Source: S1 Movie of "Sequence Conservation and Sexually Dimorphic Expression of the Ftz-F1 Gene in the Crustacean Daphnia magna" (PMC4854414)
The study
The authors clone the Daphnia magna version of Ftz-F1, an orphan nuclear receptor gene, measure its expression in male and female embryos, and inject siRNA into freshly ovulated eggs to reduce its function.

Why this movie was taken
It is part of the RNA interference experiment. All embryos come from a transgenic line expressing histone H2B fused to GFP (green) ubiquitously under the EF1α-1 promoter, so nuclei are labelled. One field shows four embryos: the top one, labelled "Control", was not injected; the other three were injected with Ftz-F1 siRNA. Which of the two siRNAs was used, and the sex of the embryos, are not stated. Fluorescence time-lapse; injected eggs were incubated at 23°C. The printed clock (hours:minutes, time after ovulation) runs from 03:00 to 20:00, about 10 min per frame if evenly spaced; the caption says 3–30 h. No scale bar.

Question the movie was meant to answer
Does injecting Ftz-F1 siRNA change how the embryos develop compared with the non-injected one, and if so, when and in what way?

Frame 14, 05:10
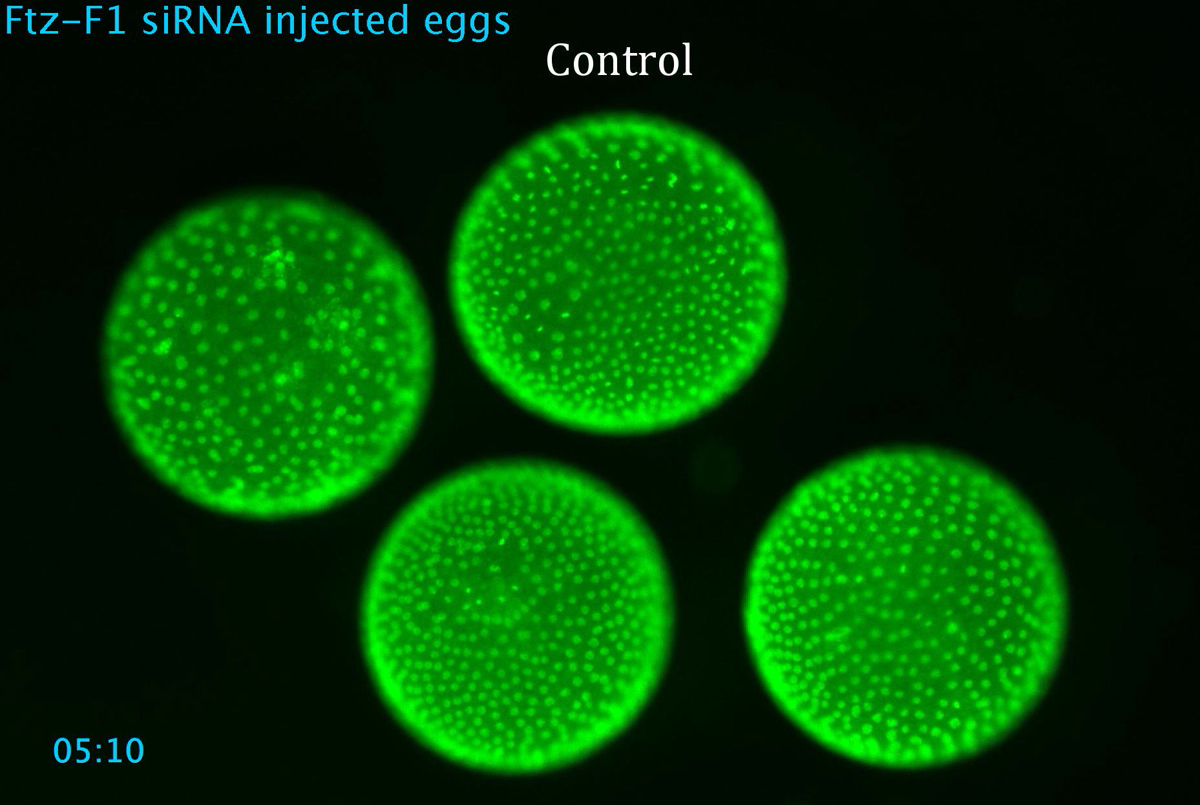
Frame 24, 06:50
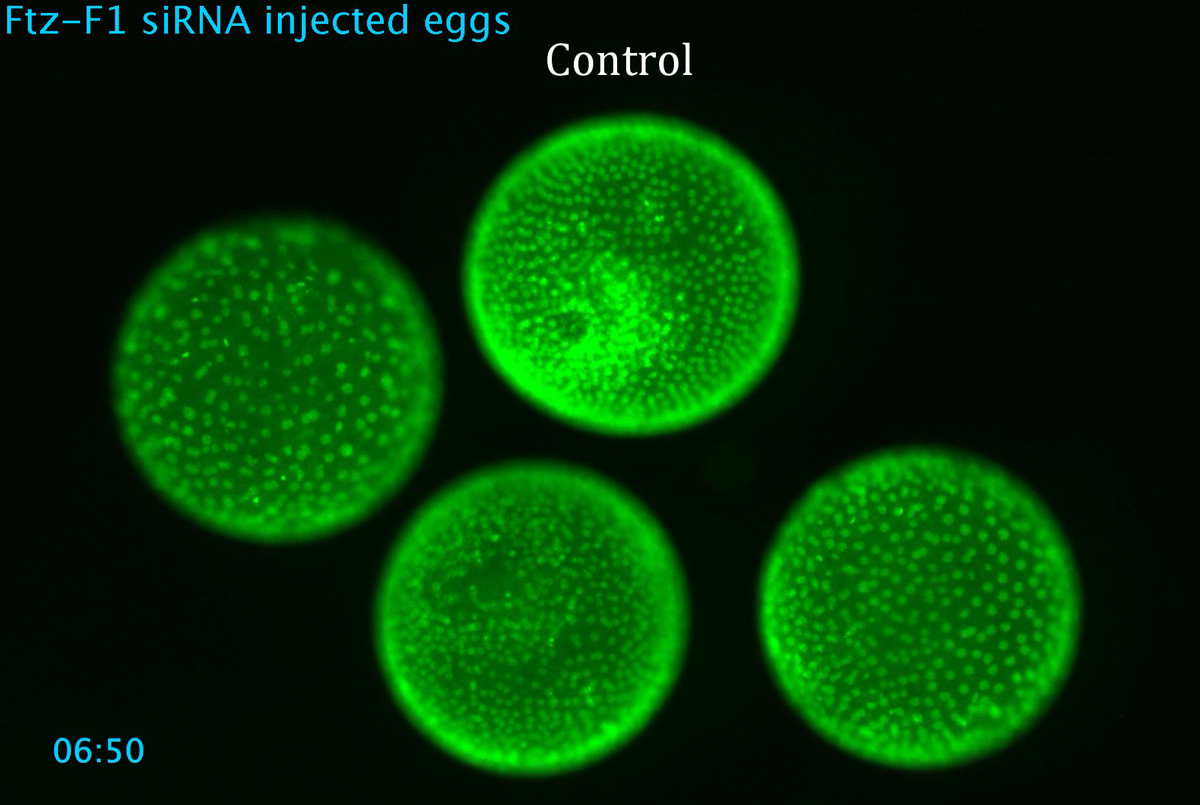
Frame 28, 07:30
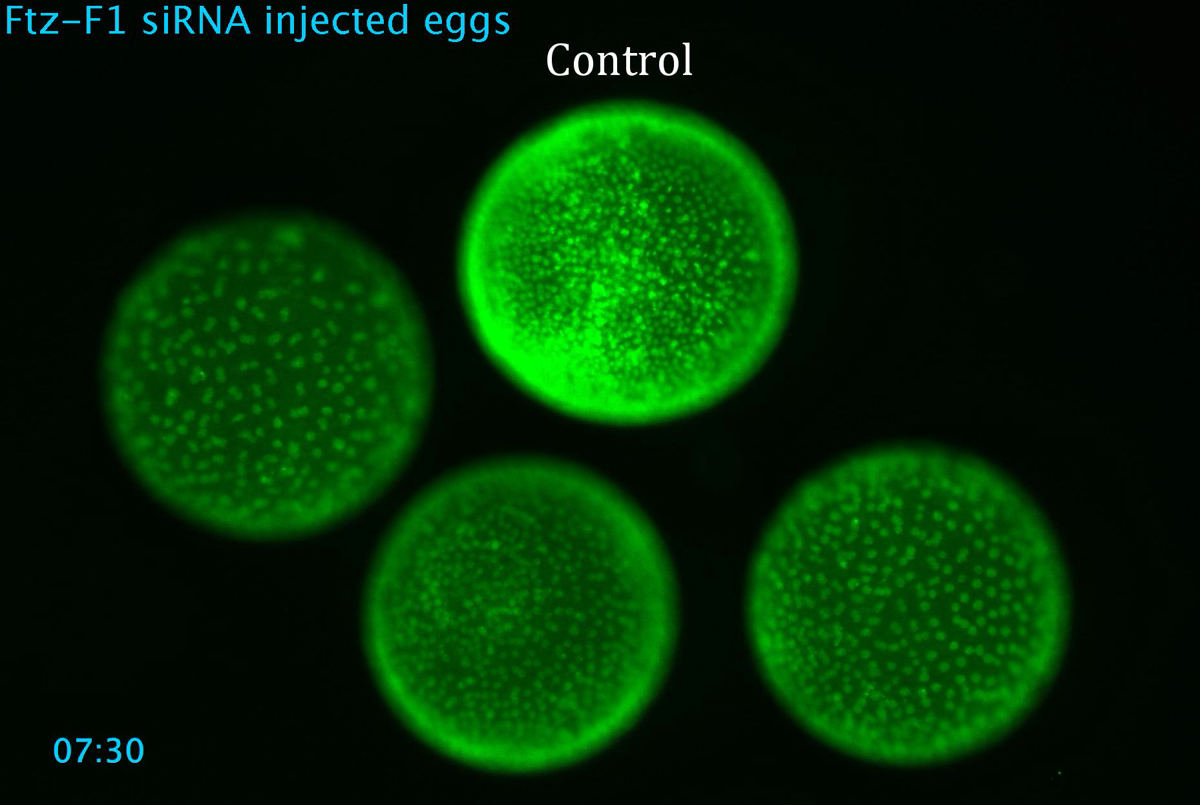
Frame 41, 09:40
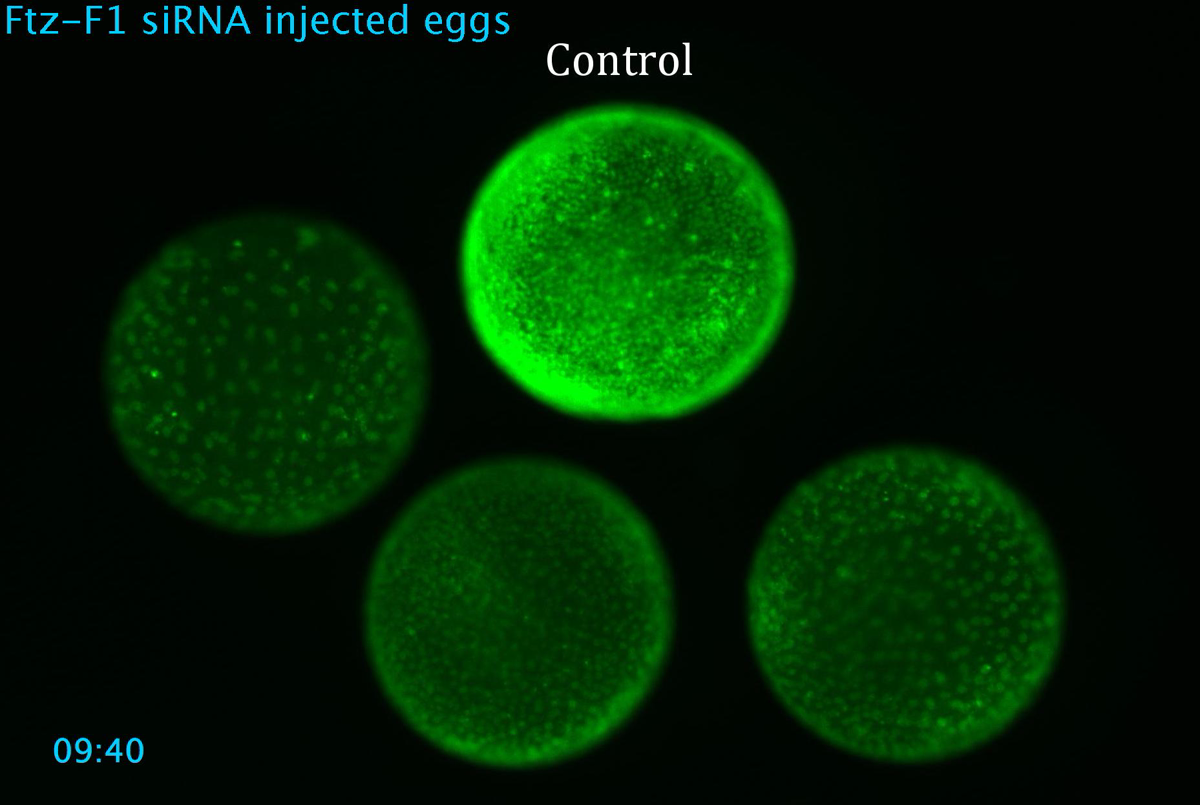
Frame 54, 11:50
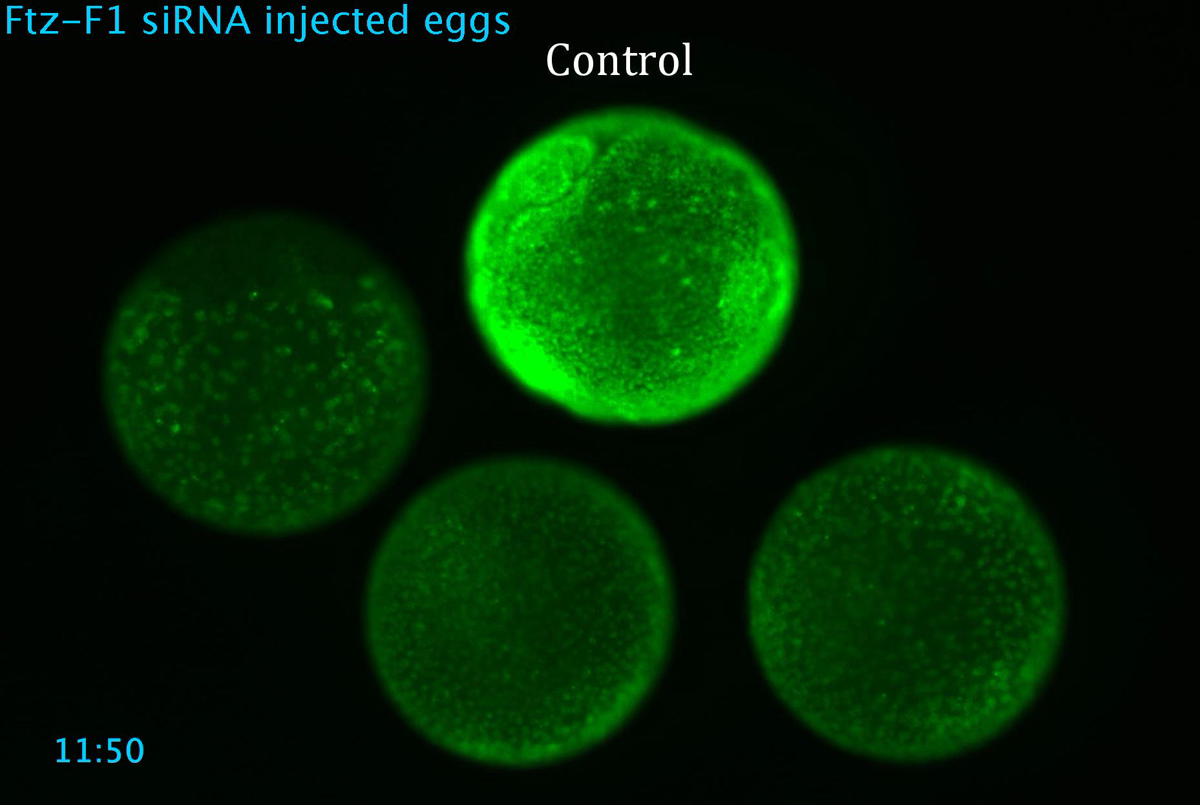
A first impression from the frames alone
H2B-GFP surges in the control only, starting at gastrulation; the injected eggs show no surge. The control's signal is about equal to the right injected egg's at 06:10. It climbs to about 2.4 times that of the right and lower eggs by 08:50, then levels off. The injected eggs keep nearly constant ratios to one another, so much of their apparent dimming is probably display scaling. The reporter is driven by a ubiquitous promoter, so the step may mark the onset of strong zygotic expression. Its absence in all three injected eggs, including the densely nucleated lower one, could mean they stop at or before zygotic genome activation and that failed gastrulation is a consequence. Fewer nuclei or general sickness are alternatives. The early start of the gap and its plateau are not mentioned in the background.

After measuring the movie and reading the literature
Uninjected egg outshines the injected eggs from gastrulation
From about six hours, when the one uninjected water-flea egg gastrulates, its overall nuclear glow more than doubles relative to each of three siRNA-injected eggs, but every frame appears to have been contrast-stretched separately, so the movie cannot show whether it brightened or they faded.

The tests that would decide this finding cannot be run: there are no raw intensities, no filmed control-siRNA egg and no transcription assay. What follows rests on one uninjected egg and three injected ones.

A Daphnia egg of this line starts with H2B-GFP protein from its mother and must later make its own. The first reader proposed that the control does so at gastrulation and that the injected eggs never do because they fail to activate their genome.

The relative gap is real in 3 of 3 comparisons. Control/right whole-egg signal goes from 1.01 at 06:10 to 2.38 at 08:50, control/lower from 0.99 to 2.33, and control/left from 1.10 at 06:00 to 2.75 at 09:00. It then eases slowly.

An absolute surge is not shown. About 0.18% of pixels sit at 255 in every frame, as automatic contrast gives, and from frame 25 the brightest lie in the control. The same scaling undermines the paper's phrase 'GFP intensity started to weaken' if it was judged from this display.

More nuclei do not explain the gap by themselves. The control's disc count doubles between 05:00 and 06:00, 69 to 150, with control/right rising only from 0.90 to 0.98. Each nucleus also becomes relatively brighter, but modestly: 1.25-1.45 against the right egg at 07:00-07:50, and up to 1.75 against the left at 09:20, falling back later. Larger values against the right egg follow a focus change at frame 31, so I set them aside. New synthesis in the control fits the known timing, since the same reporter given as plasmid appears about 6 h after injection. It remains inference, and loss of GFP in all three injected eggs is the main rival.

Failed genome activation as the cause of arrest is weaker. In 2 of 3 injected eggs nuclear counts level off by about 05:40, around or before the start of the gap; the third levels at about 06:20. That third egg has a pit-like area with crowded cells. Disc counts in two eggs even climb again after 09:40. Elsewhere in the paper 18 of 40 Ftz-F1 siRNA eggs formed eye pigment, and L32 was near control in 2 of 3 knockdown samples. Those eggs were not filmed.

The source paper already reports the divergence and its onset. What is left is a measured time course and a warning about its display.

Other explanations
1. Injected eggs lose H2B-GFP, as the paper's wording implies: about 25% as the main cause. FOR: relative nuclear contrast falls late in all three, the left egg's upper part empties, the lower egg swells or ruptures at 18:20. AGAINST: their mutual ratios barely move over 06:10-08:50. A similar loss in all three would look the same, so not excluded.
2. General failure of zygotic genome activation in the injected eggs, causing the arrest: about 8%. FOR: no relative rise in 3 of 3. AGAINST: left and right eggs (2 of 3) stop gaining nuclei, or nearly so, by about 05:00-05:40, before or as the gap starts; the lower egg does not fit this, levelling only at about 06:20. The lower egg (1 of 3) shows a pit-like area with crowded cells. In the paper's other injected eggs 18 of 40 formed eye pigment (4/11, 8/10, 6/19; 6 of the last group were used for RNA), and L32 was near control in 2 of 3 knockdown samples at 24 h (one gene, possibly maternal). None of these last eggs was filmed.
3. Geometry, crowding and focus alone: about 12%. FOR: rise starts at the pit; focus changes near frames 25 and 31. AGAINST: whole-egg ratios climb smoothly across both.
Against any reading of full arrest: disc counts rise again in the right egg (98 to 135, 09:40-13:20) and the left (69 to 92), by slow division or by nuclei moving into view.
Ftz-F1 loss, injection damage and off-target siRNA cannot be separated on this movie.

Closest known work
PMC4854414 (source, opened): nearest. Same movie, same divergence after 6 h, described as weakening in injected eggs. Left as new: only the relative time course, the evidence of per-frame scaling and the approximate nuclear counts.
PMC3445449 (opened): same transgene; maternal protein early, cleavage desynchronised after the 8th division, gastrulation 4 h 40-5 h 40 min, plasmid-borne nuclear GFP about 6 h after injection. Same: reporter timing. Differs: no intensity curve in the text read, no RNAi.
PMC7546464 (passages opened): H2B-GFP line; Spo siRNA embryos resemble siControl until stage 2, then arrest, as for EcR; 20E rescues. Same: stop at gastrulation after knockdown. Differs: has control siRNA and rescue; no GFP intensity result in the passages read.
PMC10709309 (passages opened): mouse Nr5a2 knockdown or knockout embryos passed 2C with the zygotic genome largely activated, then failed 4-8C gene activation and arrested at morula; it notes a conflicting report of maternal NR5A2 need. A relevant warning against equating loss of an NR5-family receptor with a general activation block; different animal and stage.

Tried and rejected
Gain from pixel noise: noise tracks displayed brightness across eggs and frames alike, as compression would give. Gain from empty background: contains egg halo and is rescaled at the low end. First segmentation returned nothing; replaced by a check with overlay inspection. Rechecked at three thresholds with focus measures: this removed my earlier use of control/right per-nucleus values after frame 30, and my earlier statement that crowding explains the early gap. No direct timing of Daphnia genome activation found.

